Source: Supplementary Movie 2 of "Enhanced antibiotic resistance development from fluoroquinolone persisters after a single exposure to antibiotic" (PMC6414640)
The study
The authors treat stationary-phase E. coli with the fluoroquinolone ofloxacin (5 μg/mL for 5 h, about 80 times the MIC), wash the drug away, and study what happens to the bacteria afterwards. Persisters are the rare, non-mutant cells that survive such a treatment and can give rise to a new population.

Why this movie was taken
It is a second replicate (one of six biological replicates) of the basic recording of treated wild-type cells during recovery; untreated cells and mutants were filmed separately. The strain is MG1655 carrying a PrecA-gfp reporter plasmid. Cells lie on LB agar with kanamycin (to retain the plasmid) and no added ofloxacin, although washing may leave a trace. Single panel: phase contrast in grey, with GFP in green. GFP reports activity of the recA promoter, used as a readout of the SOS response to DNA damage. Images were taken every 12 min. No clock or scale bar is visible in the frames seen.

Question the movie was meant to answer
How do the shape, growth, division and reporter signal of individual treated cells behave during recovery, and do cells differ from one another?

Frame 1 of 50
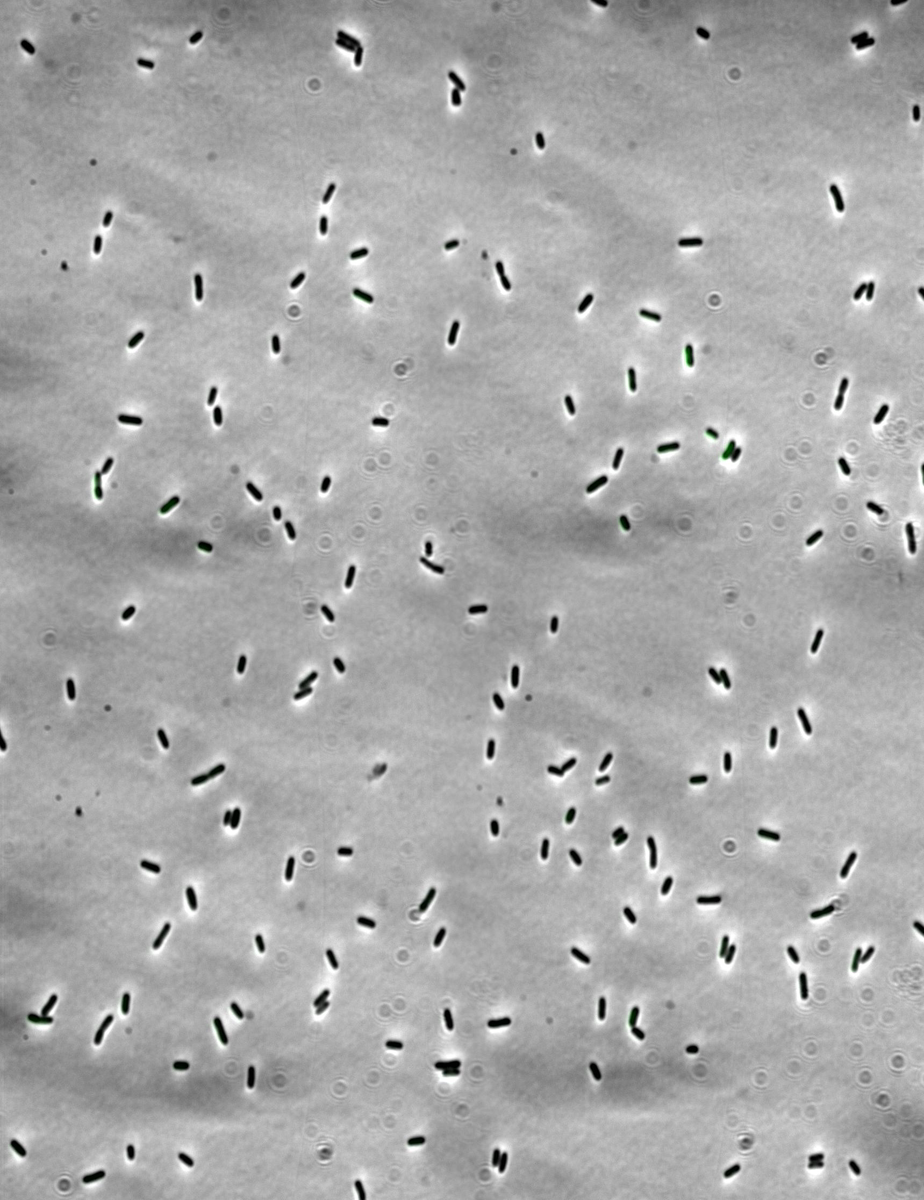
These are stationary-phase E. coli, small rods that have just been moved from a starved, ofloxacin-treated culture onto fresh nutrients. Ofloxacin traps gyrase and topoisomerase IV on cut DNA, and these complexes can become double-strand breaks, especially once replication or transcription collides with them. From other work, RecBCD processes broken ends and loads RecA; the RecA filament then triggers LexA self-cleavage, which derepresses SOS genes, including recA itself and sulA, whose product blocks FtsZ and halts division while repair proceeds. PrecA-gfp reports that derepression, though GFP is stable and lags promoter activity. The recording asks which cells can repair, regrow and eventually divide.

At this point the population is still morphologically dormant: nearly all cells are short, separate or paired rods with no filaments, as expected of cells that stopped growing before treatment. Almost all are phase-dark, so their envelopes and dense cytoplasm are largely intact; one pale, ragged cell has probably lysed. Intactness does not show viability, because the lethal damage is to DNA. Reporter signal is faint in most cells and clearly higher in a few, so cells already differ, perhaps in damage, in capacity for gene expression or in plasmid copy number. Nothing yet distinguishes a future persister.

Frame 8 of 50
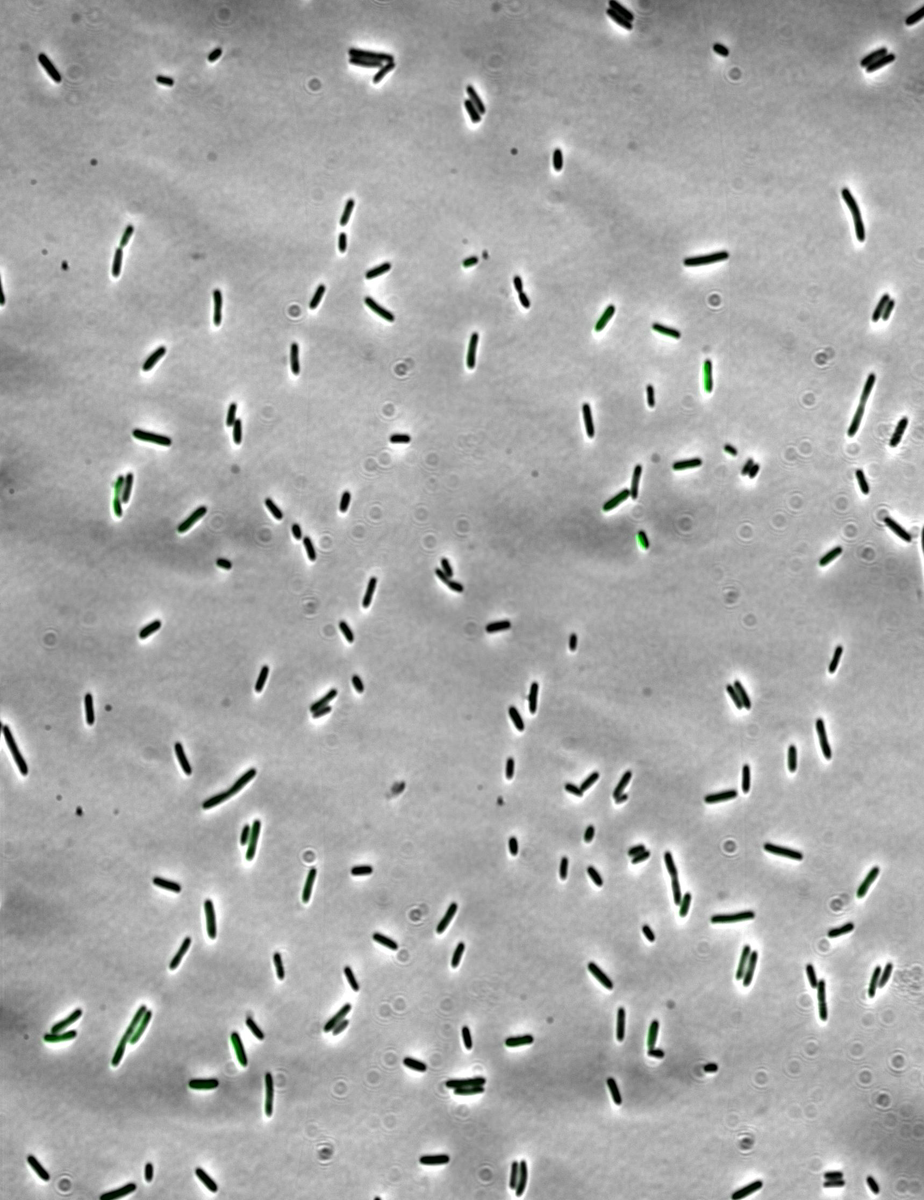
Many cells are leaving stationary-phase arrest and rebuilding mass without clearly dividing. Over about 84 minutes they change little for the first 24, then from about 48 minutes many lengthen, some to nearly twice their starting length, while others stay short. Renewed growth shows that these cells can still make protein and envelope despite drug-damaged DNA; it does not show that they can repair it.

The recA reporter rises over the same period in many elongating cells, so SOS induction is probably building as metabolism, transcription and replication resume and expose the breaks. Growth and signal are only loosely coupled: some long cells remain dim, and a few short ones are bright or brighten without lengthening. One cluster that was among the brightest at the start loses nearly all its signal without growing, so dilution cannot explain the loss; leakage of GFP through a failing envelope is possible.

Where partners now lie side by side, they were probably already paired or constricted at the start. SulA may be blocking FtsZ, but stationary-phase cells also enlarge before their first division, so a true block is not yet demonstrated.

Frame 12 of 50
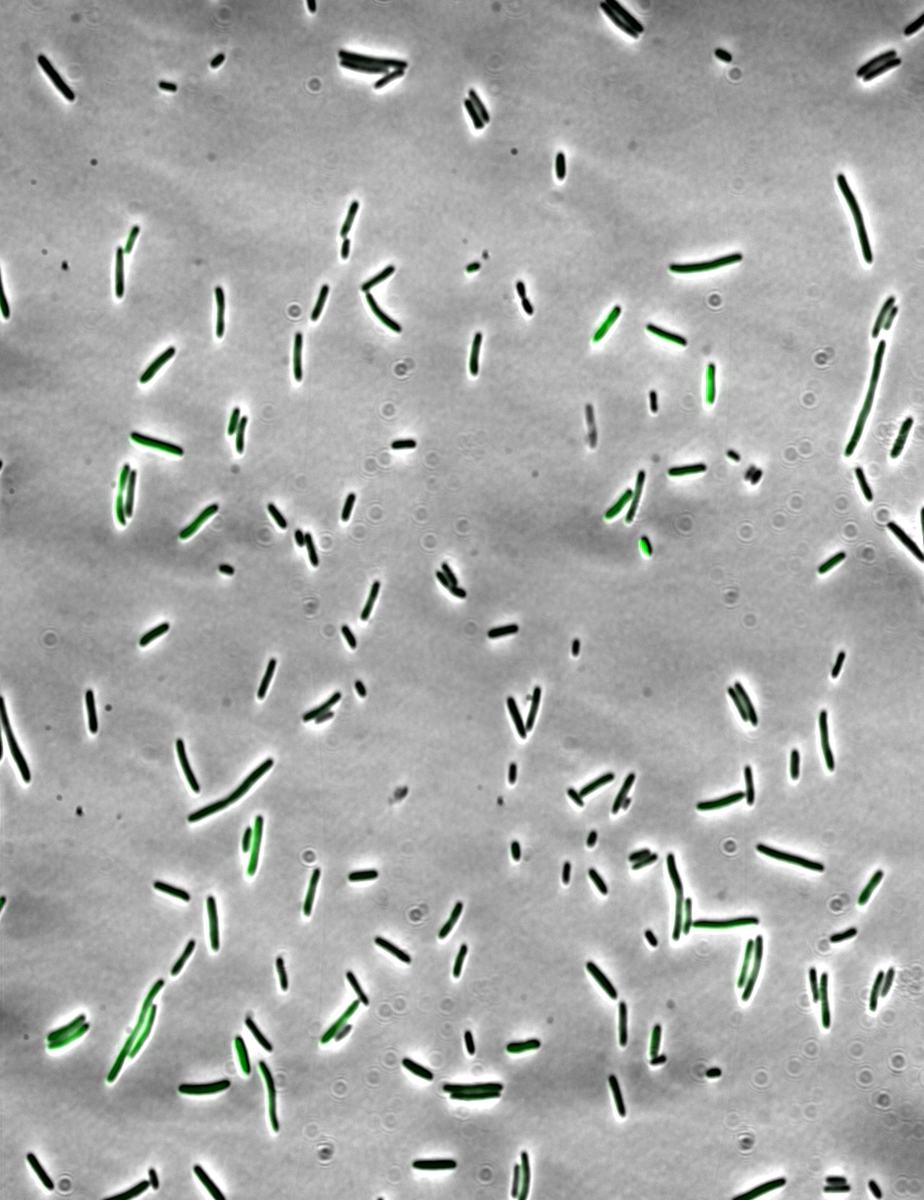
The growing cells are becoming filaments: they keep adding mass and envelope while division stays off. Several of the longest gain roughly 60% or more in length over these 48 minutes, and no cell clearly splits. One filament that looked pinched at mid-cell nearly doubles in length and remains continuous. This strengthens the case for a real division block, probably SulA holding FtsZ, though nucleoids that cannot be separated could also prevent septation.

The recA reporter keeps rising in many elongating cells. Since growth dilutes stable GFP, the rise requires continued synthesis, which fits sustained SOS induction.

Heterogeneity widens, as many short cells barely lengthen and most of these stay dim, perhaps still dormant or too damaged to resume growth. One short cell stays bright without growing, so SOS expression alone does not bring regrowth. Another cell lengthens modestly with little signal, then abruptly loses phase density within 12 minutes, probably by lysis. Resuming growth therefore does not guarantee survival.

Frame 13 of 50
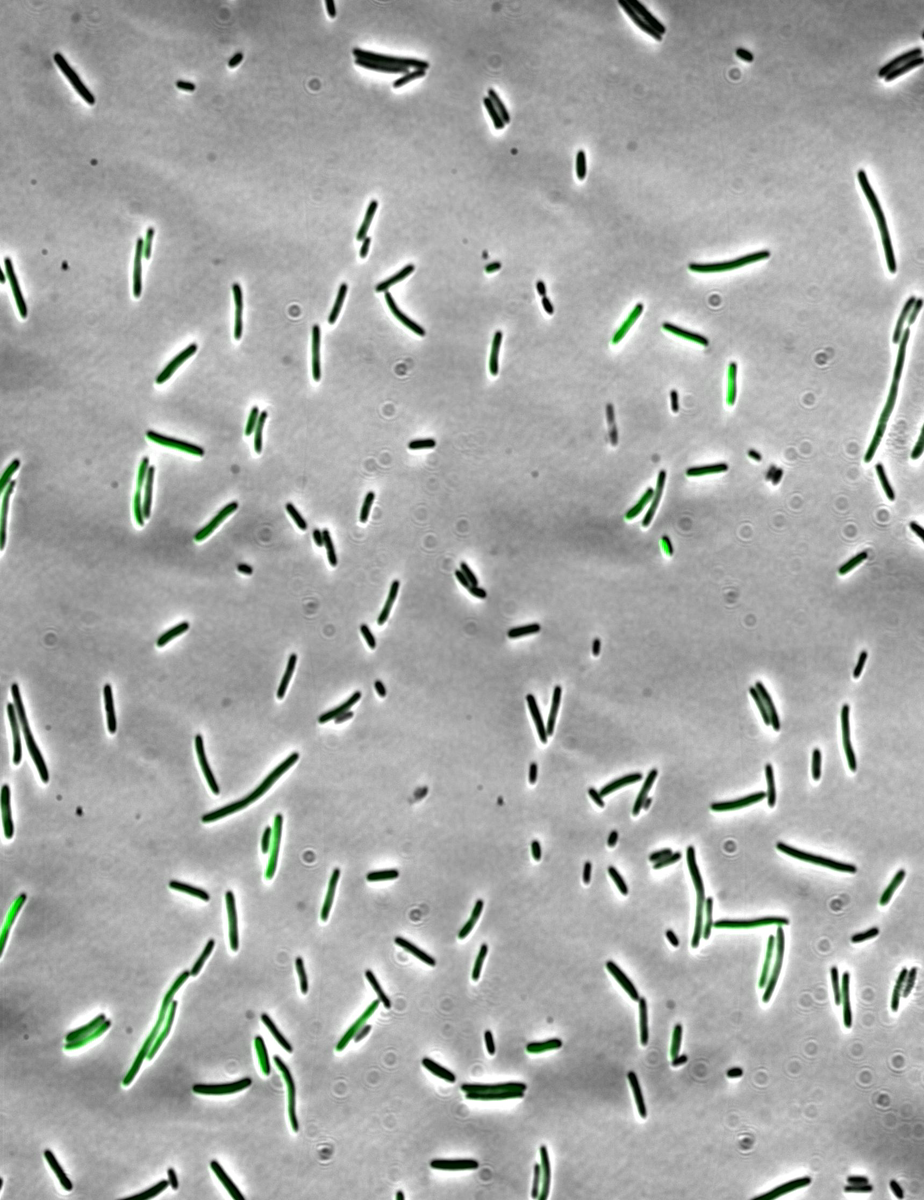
The filaments are still in the phase where growth runs without division. Many of the longest cells gain roughly 12 to 20% in length within these 12 minutes, at least as fast as before, and none clearly separates. Ribosomes, metabolism and envelope synthesis are therefore working well in these cells. The longest filaments add the most absolute length, which fits wall insertion at many sites along the cylinder, as known for MreB-guided synthesis in E. coli, rather than growth at one point. The uninterrupted elongation adds modest support for a division block, but still does not separate SulA from unsegregated DNA as its cause.

The recA reporter is largely maintained in growing cells. Holding signal against dilution implies continuing GFP synthesis, so SOS is probably still on.

The short cells barely change, including the small bright one. The arrested and filamenting classes thus persist, and no new lysis is clear.

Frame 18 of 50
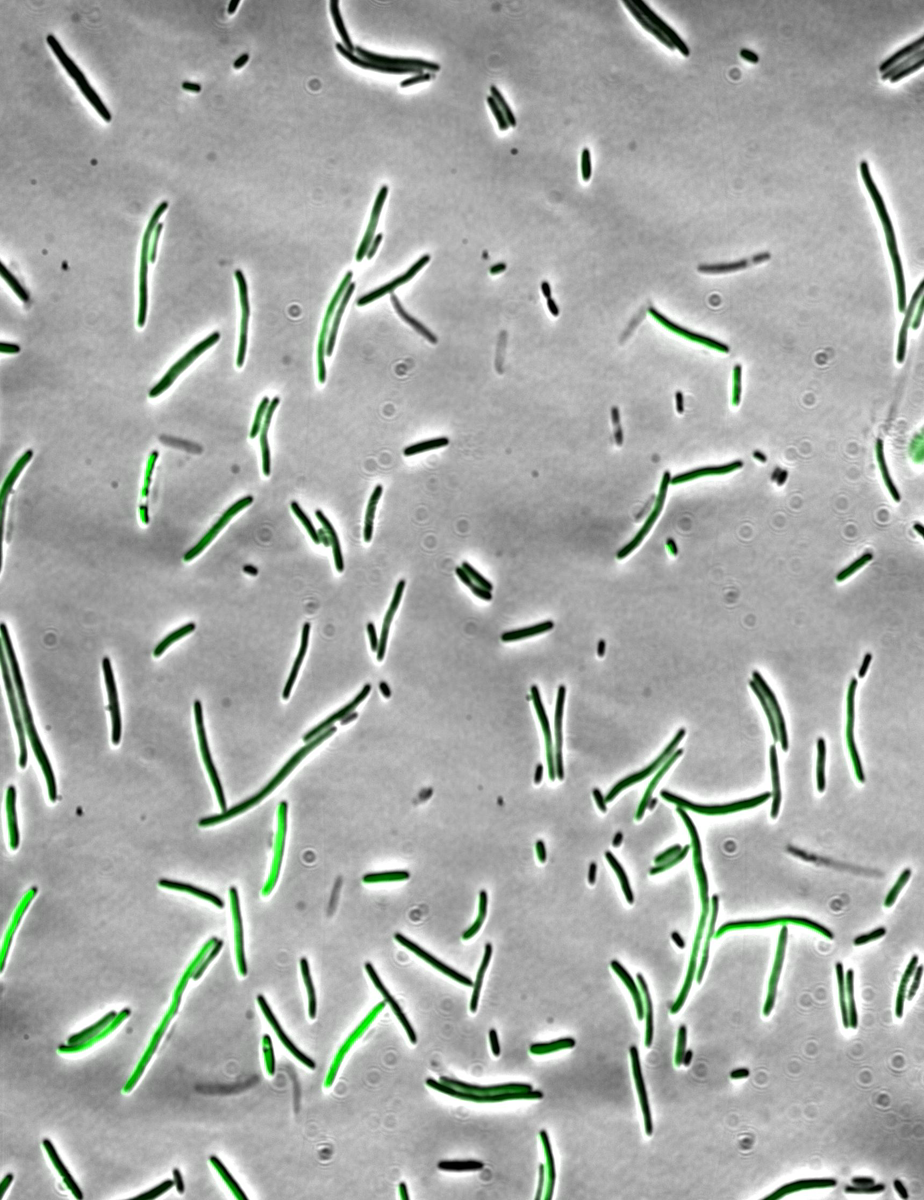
Many regrowing cells are now dying while their neighbours keep filamenting, so recovery itself has become the point of failure. At least fifteen elongated cells, including some of the longest filaments, lose phase density over this hour. Each changes within a single 12-minute interval, but at different times, so each cell probably fails on its own. Most leave pale rods, which suggests that the envelope breached and cytoplasm leaked out while much of the wall held its shape.

Both dim and bright cells lyse, and several strongly reporting ones lose their GFP along with their density, so SOS induction does not ensure survival. Failed repair probably underlies this, perhaps through a damaged chromosome that can no longer support envelope upkeep, but the movie does not show the cause. One bright cell's GFP breaks into patches beside pale spaces while the cell keeps its outline, possibly as its cytoplasm shrinks away from the wall.

Many surviving long filaments lengthen by about a third to four fifths without clear division, and many brighten, consistent with continuing SOS expression. Most short cells remain intact and nearly unchanged, so lysis falls mainly on cells that resumed growth.

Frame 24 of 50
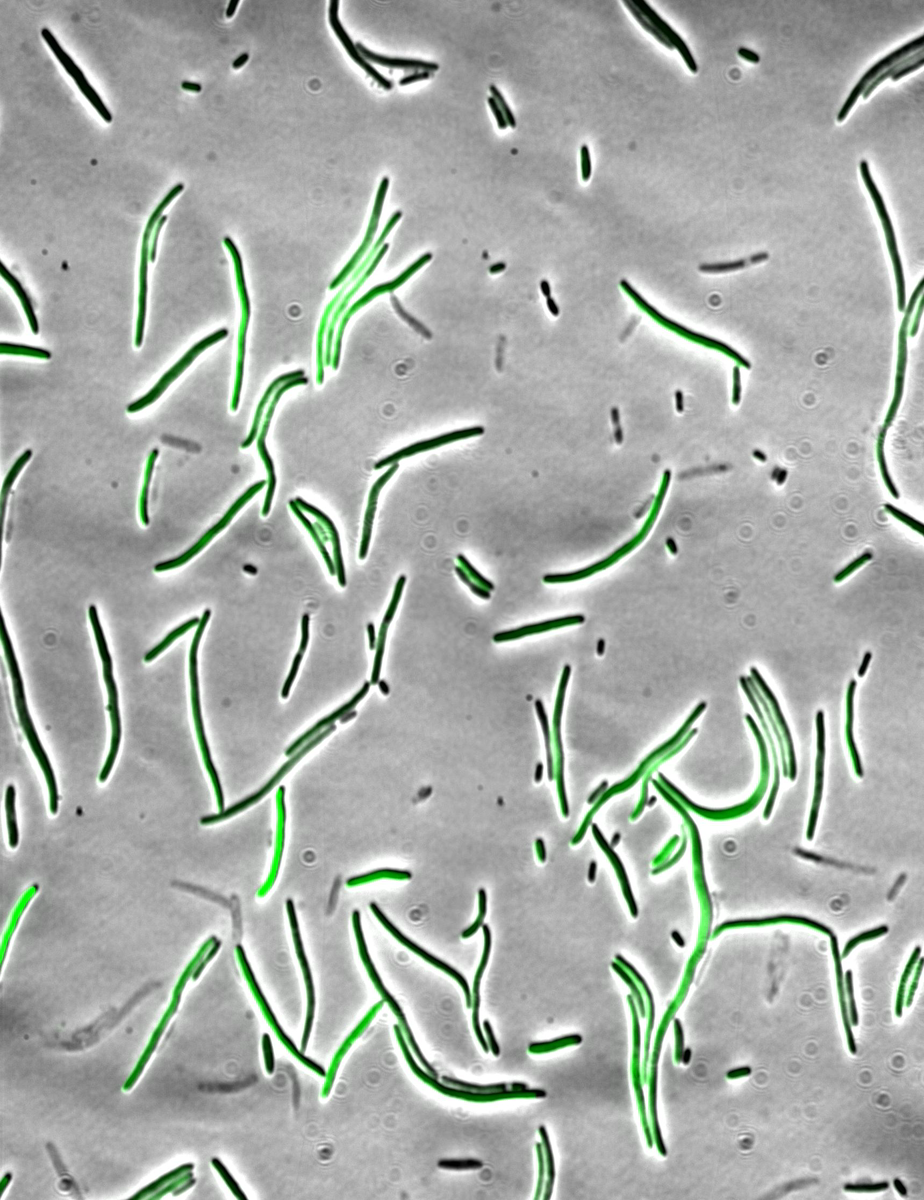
Survivors are now sorting into filaments that still grow and filaments that have stalled, while lysis continues. Over these 72 minutes several initially moderate-length rods roughly double or more in length, so some cells enter fast growth late. One of them crept for the first two and a half hours, barely doubling, and now doubles in a little under an hour with a modest, level reporter signal. In contrast, a number of long filaments and most of the brightest reporters barely extend. Growth arrest without lysis suggests that their chromosome can no longer supply what elongation needs, though the movie cannot show this.

About a dozen more elongated cells lyse, each abruptly and at its own time, including strongly reporting ones that lose GFP with their density. PrecA-gfp meanwhile rises or holds in many growing filaments, so SOS expression probably persists. No clear division occurs, even in very long cells.

The cell whose GFP had broken into patches stays intact and becomes evenly filled again, so that patchiness was reversible, perhaps a temporary plasmolysis. Most short cells remain unchanged.

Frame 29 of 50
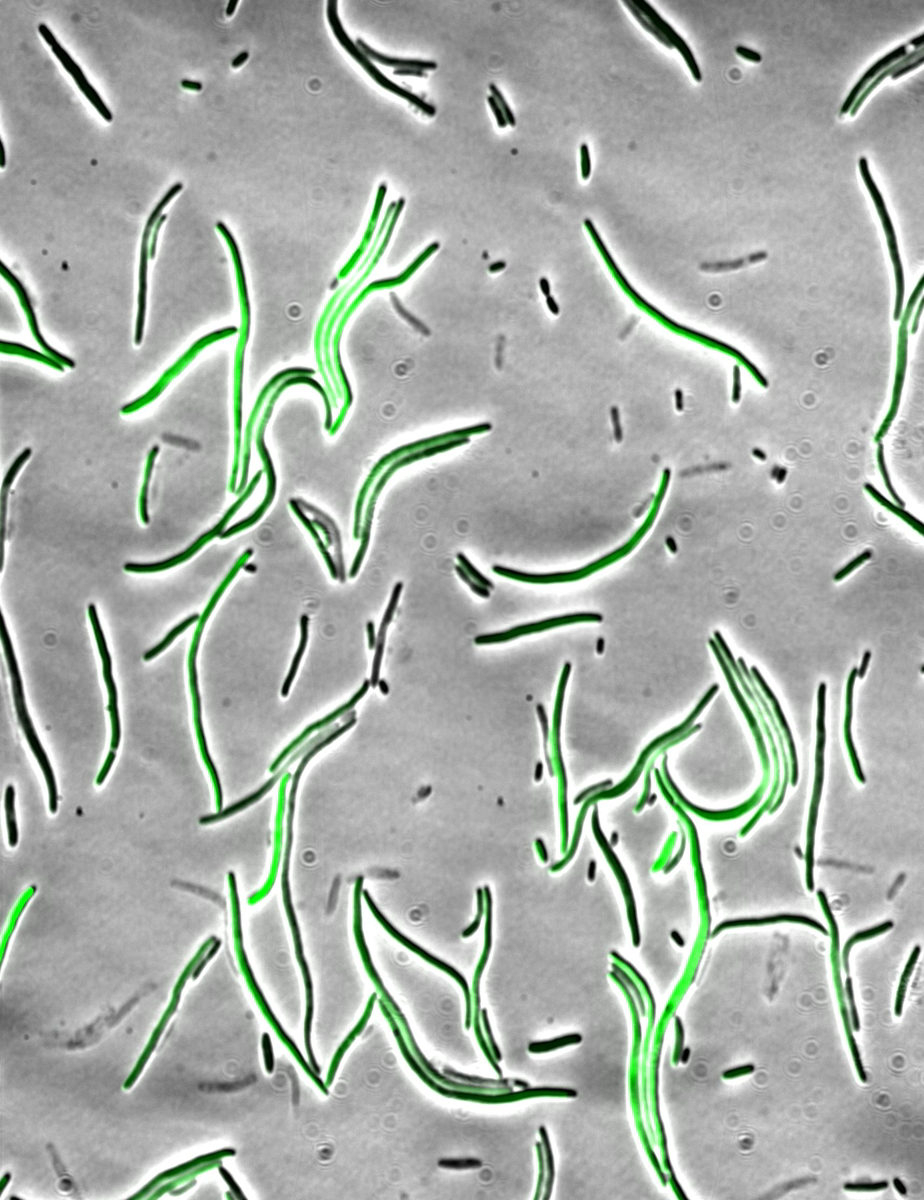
The fastest survivors keep filamenting, and division is still not established in any of them. Several filaments lengthen by about 25 to 60% over this hour, while many long neighbours and the short cells barely extend. The late-starting dim rod more than doubles, and its tip slides past a bright, stalled filament. PrecA-gfp brightens in the clustered growing filaments, so SOS expression probably continues despite dilution.

Two filaments develop pale gaps without losing their outline. One turns pale only at a pole while the rest stays dark and fluorescent; the other opens a break near its pole that is widest at about 5.4 h and narrows again 12 minutes later. Septation could seal off such pieces, but cytoplasm drawing back from the wall, as in the patchy cell that refilled earlier, fits the narrowing gap better.

Elsewhere at least three more cells lyse abruptly. One briefly leaves a GFP cloud beside it, direct evidence of envelope rupture, and a brightly reporting short filament empties last. One short, stalled cell dims yet stays phase-dark; without growth, dilution cannot explain that, so leakage or bleaching is possible.

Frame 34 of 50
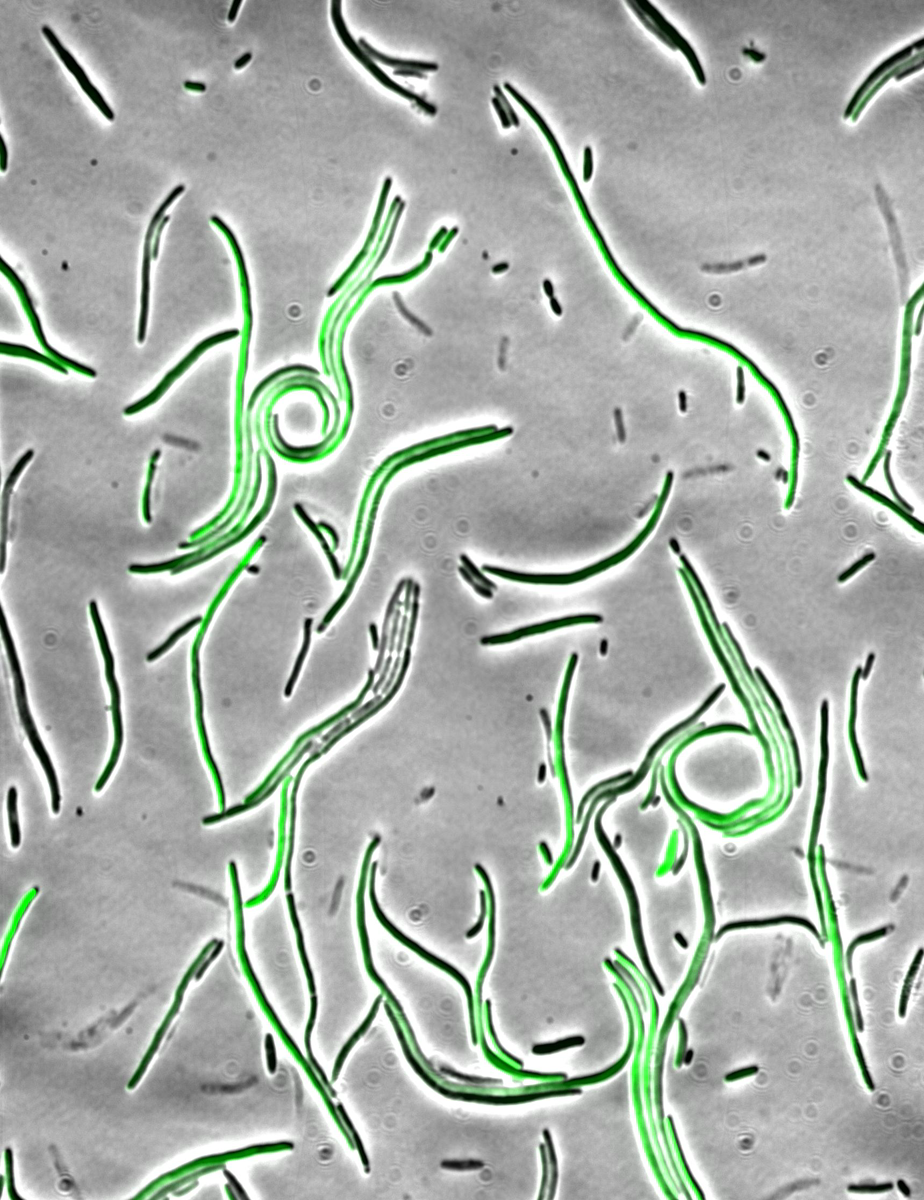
Division has now resumed in one lineage, the clearest candidate so far for persister progeny. Its founder is the late-starting dim filament: followed back, it was a short, dim rod that took about two and a half hours to double and then doubled about every 50 minutes, while PrecA-gfp rose to a modest level and held. Its leading end is continuous until 5.8 h, is broken off at 6.0 h, and by 6.6 h has become several parallel rows of much shorter cells. Such multiplication requires repeated FtsZ activity and, presumably, chromosomes that can be copied and segregated. The new cells carry little PrecA-gfp signal, as expected if repair has ended SOS: LexA accumulates again, SulA is degraded, and growth dilutes leftover GFP.

Another, brighter filament cuts off short, still-reporting pieces at its tip from about 6.2 h, which kink apart, so division near a pole can precede GFP dilution.

Division remains exceptional. One isolated filament roughly doubles in length without visible septation, and others buckle into coils as they extend. Many long cells stay stalled, another long filament lyses abruptly within the first 24 minutes, and a short cell that never grew swells and loses density soon after, so dormancy is not full protection.

